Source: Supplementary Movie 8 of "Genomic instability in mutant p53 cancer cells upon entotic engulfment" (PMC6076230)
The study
The authors mix fluorescent human cancer cells that carry mutant p53 or have no p53, and follow cell-in-cell structures, in which one living cell (the internal cell) is enclosed by another (the host).

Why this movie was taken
It belongs to a set of time-lapse recordings following host and internal cells after engulfment. The cells are A431 (human; normally p53 R273H). According to the matching figure, both host and internal cell here are CRISPR p53 knock-out cells. Cells carry eGFP (green) or mCherry (red); these colours label whole cells and do not report p53 or cell state. The host is green; the internal cell's colour is not stated, but is presumably red. Single panel, green and red overlaid, live 2D imaging in a glass-bottom dish. The methods give one image every 10 min and up to 72 h of imaging for such structures; the interval between the frames of this file is not stated. No clock or scale bar is visible in the frames seen.

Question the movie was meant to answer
What happens over time to a p53 knock-out host cell that contains another cell?

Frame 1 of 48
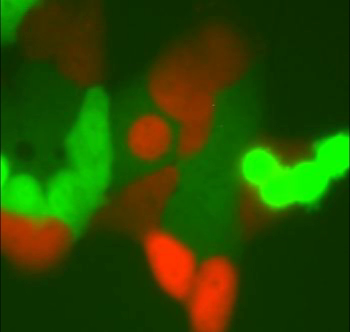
The system is a cell-in-cell structure in a mixed layer of A431 carcinoma cells: an eGFP host, reported to be p53 knock-out, and probably the round mCherry cell at its centre. In other epithelial cancer cells, such structures often form by entosis, in which E-cadherin contacts and actomyosin contraction drive one cell into a softer neighbour. The internal cell then sits in a host-membrane vacuole and may be degraded after lysosomes fuse with it, divide, or escape. The host carries a bulky load that can displace its nucleus and hinder its division. The movie asks whether a host lacking p53 survives this, divides or dies.

At the start, engulfment seems complete and both partners look intact. The internal cell is almost perfectly round, as expected for a cell freed from the substrate and confined in a vacuole, and its even mCherry suggests that its membrane still holds its cytosol. Dim eGFP host cytoplasm surrounds it, spread thin with no blebbing, although host borders are hard to separate from adjacent eGFP cells, and one 2D view cannot prove full enclosure. Most neighbours are spread and attached; a cluster of very bright, rounded eGFP cells nearby could be mitotic, loosely attached or dying.

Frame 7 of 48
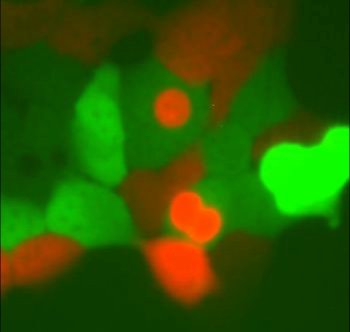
The p53-null host carries its load without dividing or dying, while the internal cell slowly loses volume. The internal cell stays round and evenly filled with mCherry; its diameter falls by about 10%, while its mCherry becomes about a fifth brighter. Brightening with shrinkage fits water loss that concentrates the cytosol better than digestion, although a focus shift could contribute; there is no fragmentation or mCherry leak into the host. Host cytoplasm now stands out on all sides of it, strengthening the case for full enclosure.

The surrounding cells are cycling, so conditions support mitosis. Several mCherry neighbours round up and form pairs, most of which respread quickly. The brightest one below the host stays round for about three frames before splitting into two joined daughters. Its slower mitosis might reflect crowding or a spindle-checkpoint delay. These daughters remain round against a brighter rim of eGFP cytoplasm, so they may lie on or be entering another cell; one plane cannot tell. The very bright eGFP cells, separate round lobes at first, smooth into one broad mass that extends a small process, so simple mitosis is less likely.

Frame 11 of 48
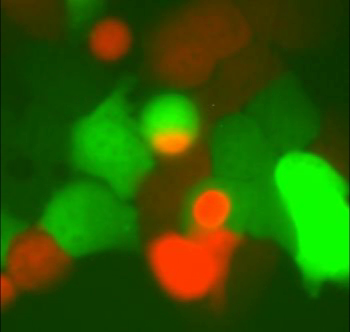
The host appears to enter mitosis with the internal cell still inside. It stays spread for two more frames, then draws in within one frame step to a smooth, compact sphere. Its eGFP brightens, as expected when the same cytoplasm becomes thicker. In dividing epithelial cells, such rounding comes from loosened adhesions, a contractile actomyosin cortex and rising internal pressure. Early death could also round the host, but it shows no blebs or eGFP loss; a cleavage furrow would settle it.

The internal cell first lies centrally, then becomes a flattened cap at the host's edge. The pressurised host, and perhaps its spindle, probably pushes this load aside. The mixed signal there fits host cytoplasm above or below it, rather than fusion.

Of the joined mCherry daughters, one stays round within the eGFP rim, so it may be engulfed; the other has apparently slipped out and is spreading. The bright eGFP cluster elongates and extends protrusions, which argues against simple death.

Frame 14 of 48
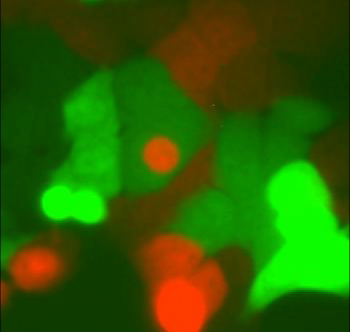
The host leaves its rounded state alive but, apparently, undivided. Within one frame step of rounding it flattens into a single broad cell, and its eGFP dims as the cytoplasm thins. The internal cell becomes round again inside it, still filled with mCherry, so its cap shape was reversible deformation and early host death is now unlikely. Two eGFP neighbours round up in turn and each splits into two distinct daughters, whereas I see no furrow or second daughter from the host. It may have failed cytokinesis, with the load blocking the contractile ring, or slipped out of mitosis; either could make it tetraploid, a state that p53 loss is known to tolerate. A division between frames, or rounding without mitosis, remains possible, since nuclei are unlabelled.

The mCherry daughter within the eGFP rim keeps touching its mCherry neighbours, then joins them as the eGFP cell loses its cavity. It was therefore probably only partly enclosed, or has escaped.

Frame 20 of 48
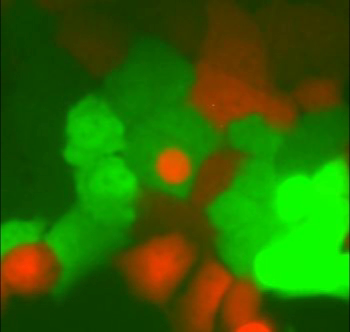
The host stays alive and attached, still without a clear division, but its eGFP body gradually becomes lobed. By the last two frames, a slightly brighter region around the internal cell meets a dimmer one above, with notches and a faint border between them. It could be one binucleate host with two lobes, or the host overlapping a thin neighbour. Two daughters separating late are less likely, because no rounded pair was seen and the faint border emerges several frames after the host flattened. Without nuclear or membrane labels this stays open.

Neighbouring divisions show what a completed one looks like: two eGFP cells beside the host are spread, appear as rounded daughter pairs one frame later, and are flattened again by the next. Cytokinesis could therefore be missed between frames, but it should leave two outlined cells at once, not one body that becomes lobed later.

The internal cell remains round, evenly filled with mCherry and almost constant in size. Its earlier shrinkage has slowed, and neither rapid degradation nor escape is evident. The very bright eGFP cluster keeps changing shape, which fits living, motile cells.

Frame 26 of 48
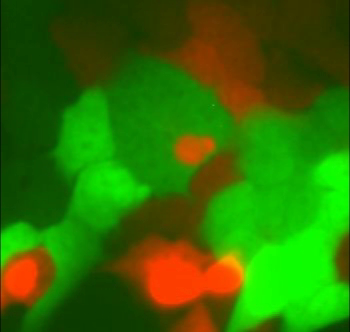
The internal cell now changes shape actively or is being deformed, while the p53-null host stays alive and attached. After remaining round for three more frames, by which time its diameter is about a quarter below its starting value, it pushes out one bud toward the nearer host edge. The bud persists and becomes a lobe joined by a neck. The total profile of body plus bud does not shrink, so contents are being shifted rather than lost. mCherry dims modestly, by about 15%, while the host's eGFP does not, which fits a thinner cell or slight loss of the protein. A large bleb, driven by actomyosin squeezing cytoplasm outward, explains this most simply; early fragmentation of a dying cell, unequal division or an escape attempt cannot be excluded from one plane.

The host's two apparent parts merge into one broad, smooth eGFP body with no border. A single cell after failed cytokinesis, perhaps binucleate, is therefore more likely than two daughters, although nuclei are unlabelled. Beside it, an mCherry neighbour rounds up and apparently divides within a frame or two, so conditions still permit mitosis.

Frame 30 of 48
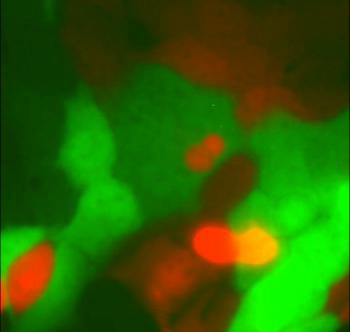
The internal cell becomes two-lobed inside the living p53-null host but does not lose material visibly. Its bud does not retract: it grows into a rounded lobe while the main body gets smaller, and their combined profile stays nearly constant, so contents are probably moving through the neck. The two still touch. A large persistent bleb or a constricted cell fits this; a fragment pinching off and unequal division remain possible, and the more similar sizes make the last harder to dismiss. mCherry is steady until the last frame, when it dims together with the host and the whole field, so that drop is a change in imaging and not digestion. The host stays broad and smooth, without blebs, a new border or another rounding.

Just below the host, a very bright mCherry cell appears to be pushing into, or over, an eGFP neighbour. Its front overlaps eGFP only as a thin edge at first, then in roughly half its length, and a narrow waist persists until the last step. In entosis, a half-entered cell often has such a waist as actomyosin drives it inward. One plane cannot separate this from crawling over the neighbour.

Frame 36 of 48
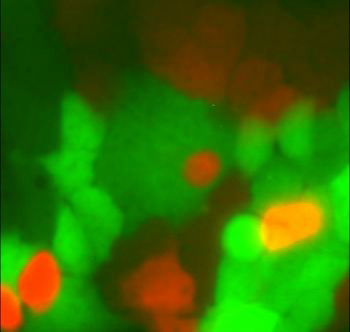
The internal cell is holding together. Within one frame step its two lobes merge into one smooth oval, which then rounds up with mCherry evenly spread through it. Fragmentation and division now look unlikely: the lobe was probably a large, reversible bleb or constriction, in which actomyosin squeezes cytoplasm outward and then draws it back. mCherry stays below its level before the lobe formed while the host's eGFP largely recovers, so the cell may be flatter or slowly losing the protein. Separate bodies overlapping in depth remain possible, and this does not prove viability.

The host stays broad, attached and undivided while eGFP neighbours cycle around it. The two on one side are sisters, born from one division just after the host's failed one; about 20 frames later both round up and divide almost together. Another on the opposite side rounds and yields two daughters. The host, which has not rounded again, is therefore delayed relative to these neighbours.

The bright mCherry cell below slides fully into the eGFP area, loses its waist, turns and becomes angular. At first eGFP is as bright over it as around it, then slightly dimmer, so it may lie on top or be settling between or into eGFP cells; an eGFP cell rounding beside it does not decide this.

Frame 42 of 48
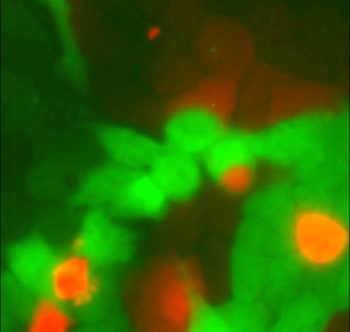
The p53-null host re-enters mitosis with its cargo and apparently divides into three. It stays spread for three more frames, then contracts into a bright sphere about 1.6 times as wide as rounded neighbours and wider than at its first rounding, as expected for an enlarged, probably polyploid cell. This comes about 30 frames after that first rounding, against about 20 between divisions in the neighbouring sisters. It remains round for two frames before three eGFP bodies of similar size replace it. This best fits a tripolar division: failed cytokinesis would leave two centrosomes, which duplicate to four and can build a multipolar spindle. In other tetraploid cells, losing p53 did not change entry into mitosis but weakened clustering of extra centrosomes, making multipolar mitosis more frequent (PMC3208627). The cargo could also have disturbed the spindle. No spindle or DNA is labelled, so unequal chromosome segregation is inferred.

The internal cell is pushed aside again, then sits at the edge of one daughter, either inherited or being released. Away from the host, an mCherry cell shrinks, blebs and sheds fragments, suggesting apoptosis; the host's three bodies are still smooth in their first frame.

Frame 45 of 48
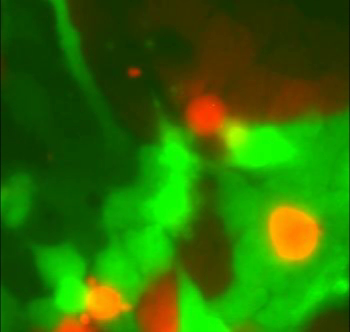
The host's three apparent daughters fail to respread normally after the tripolar division, and one seems to keep the internal cell. At first, eGFP cytoplasm rims the mCherry cargo, favouring inheritance over release. Within one frame step the daughters lose their smooth outlines: at least one becomes knobbly, as a blebbing cell does. In the next, the bodies turn ragged and patchy, with a few small eGFP specks nearby. Normal eGFP daughters in this field flatten and dim within two or three frames. The probable host daughters instead end as contracted, bright, irregular bodies, one pair left behind and another beside the cargo. This suggests damaged or poorly adhering progeny and may be the start of death, but raggedness alone does not prove it and no cell scatters into fragments. Crowding also makes each identity uncertain, since bright neighbours touch the group.

By the last frame, the cargo is probably the small body of mixed eGFP and mCherry signal beside a bright, contracted eGFP cell. The pure mCherry sphere next to it blurs its outline, so its size cannot be judged. That larger sphere is more likely a neighbour rounding up, perhaps for mitosis, but an escaped internal cell cannot be excluded.

Multipolar division commonly produces aneuploid, often inviable daughters, which would fit this failure to recover.

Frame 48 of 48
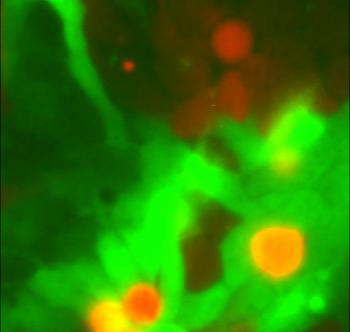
The p53-null host's apparent progeny have not recovered as the movie ends. The authors describe this host as dying after an unsuccessful tripolar division; the frames show the failure to respread more clearly than the death itself. The probable daughter pair stays contracted, bright and spiky among the eGFP cells, six frames after division, whereas normal daughters here flatten within two or three. No terminal fragmentation is seen, and bright neighbours merge with the group, so the moment of death cannot be named. The bright eGFP cell beside the cargo first swells into a broad, thick body, then contracts into an elongated, ragged shape. It could be the remaining daughter, or a neighbour rounding or piling up.

The probable internal cell persists as a small round body, now just outside that cell's brightest part. It is only slightly smaller than just after the division, but its mCherry is roughly a third weaker. This fits slow degradation, though overlying eGFP cytoplasm or a different focal depth could contribute.

The pure mCherry sphere gives way within one frame step to several flatter mCherry cells, which supports a dividing neighbour over an escaped internal cell.

So this host survived its load and one failed division, then entered a delayed, probably multipolar division with a poor outcome. Without a p53-positive comparison or labelled DNA, neither p53's role nor aneuploidy is shown here.

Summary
A cell-in-cell structure makes one carcinoma cell carry another, presumably in a vacuole, through its own cycle. Times are frame numbers because the interval is unknown. Neighbours often round and divide within a frame or two, and two eGFP sisters divide about 20 frames after their birth, so frames are probably much more than 10 min apart, perhaps about an hour.

In frames 1–9 the eGFP host stayed spread around a round mCherry cell, which shrank by about a quarter in diameter by frame 23. At frames 10–11 the host rounded, pushing its cargo to the edge, then flattened by frame 12 without a second daughter. A faint internal border at about frames 18–21 vanished by frame 23, so failed cytokinesis is more likely than division. The internal cell formed a lobe from frame 24 and was one smooth body again by frame 31. At frames 40–41 the host rounded into an unusually wide sphere, and by frame 42 three eGFP bodies replaced it. These became knobbly and ragged at frames 43–44, and the probable progeny stayed contracted and bright to frame 48 instead of flattening. A small cargo body persisted with weaker, mixed signal.

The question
The movie answers this partly. This reported p53 knock-out host tolerated its load for about 40 frames: it rounded without lasting division (frames 10–14), remained one broad cell (frames 23–39), then apparently divided into three (frames 40–42). The authors describe a failed division, then an unsuccessful tripolar division that causes the host's death. The first two fit what is seen. Death is only suggested: normal daughters here flatten within two or three frames, and the host's do not, but there is no scattering of fragments like that of a dying host in another movie of the series. In yet another, a host divided into three and its daughters respread promptly, and are reported to survive, so tripolar division need not kill. Tripolar mitosis remains an inference, because spindle and DNA are unlabelled and crowding could let a neighbour pass for a daughter. One host without a p53-positive or cargo-free comparison cannot show what p53 contributes; later work from the same group recalls that mutant p53 cells more often survive division with a cargo (PMC12218370).

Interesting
1. The host's abortive first rounding preceded its three-way division, about 30 frames later, and its cargo moved to the edge both times. The cargo may block the furrow, creating a tetraploid cell with extra centrosomes, or distort the spindle directly. I am moderately confident of the sequence and unsure of the mechanism. Labelled histone, centrin and tubulin, with inert beads as substitute cargo, would separate these.

2. The internal cell's lobe lasted about seven frames (24–30) and then merged back within one step. This could be active cortical contraction in a living cell, or passive reshaping by the host. I am fairly confident of the reversal, though not of viability. A viability reporter, LifeAct, and LC3 or LAMP1 on the vacuole, plus ROCK inhibition, would test this.

3. The bright mCherry cell that slid into the eGFP sheet at frames 26–33 then rounded up there and stayed to frame 48. From about frame 35 the eGFP signal is lower at its centre than around it, as it is at the host's internal cell, so it may displace eGFP cytoplasm rather than lie on top. It could be a second engulfed cell, or one wedged between cells. Confidence in engulfment is low to moderate. Confocal stacks with a host-membrane marker would decide.

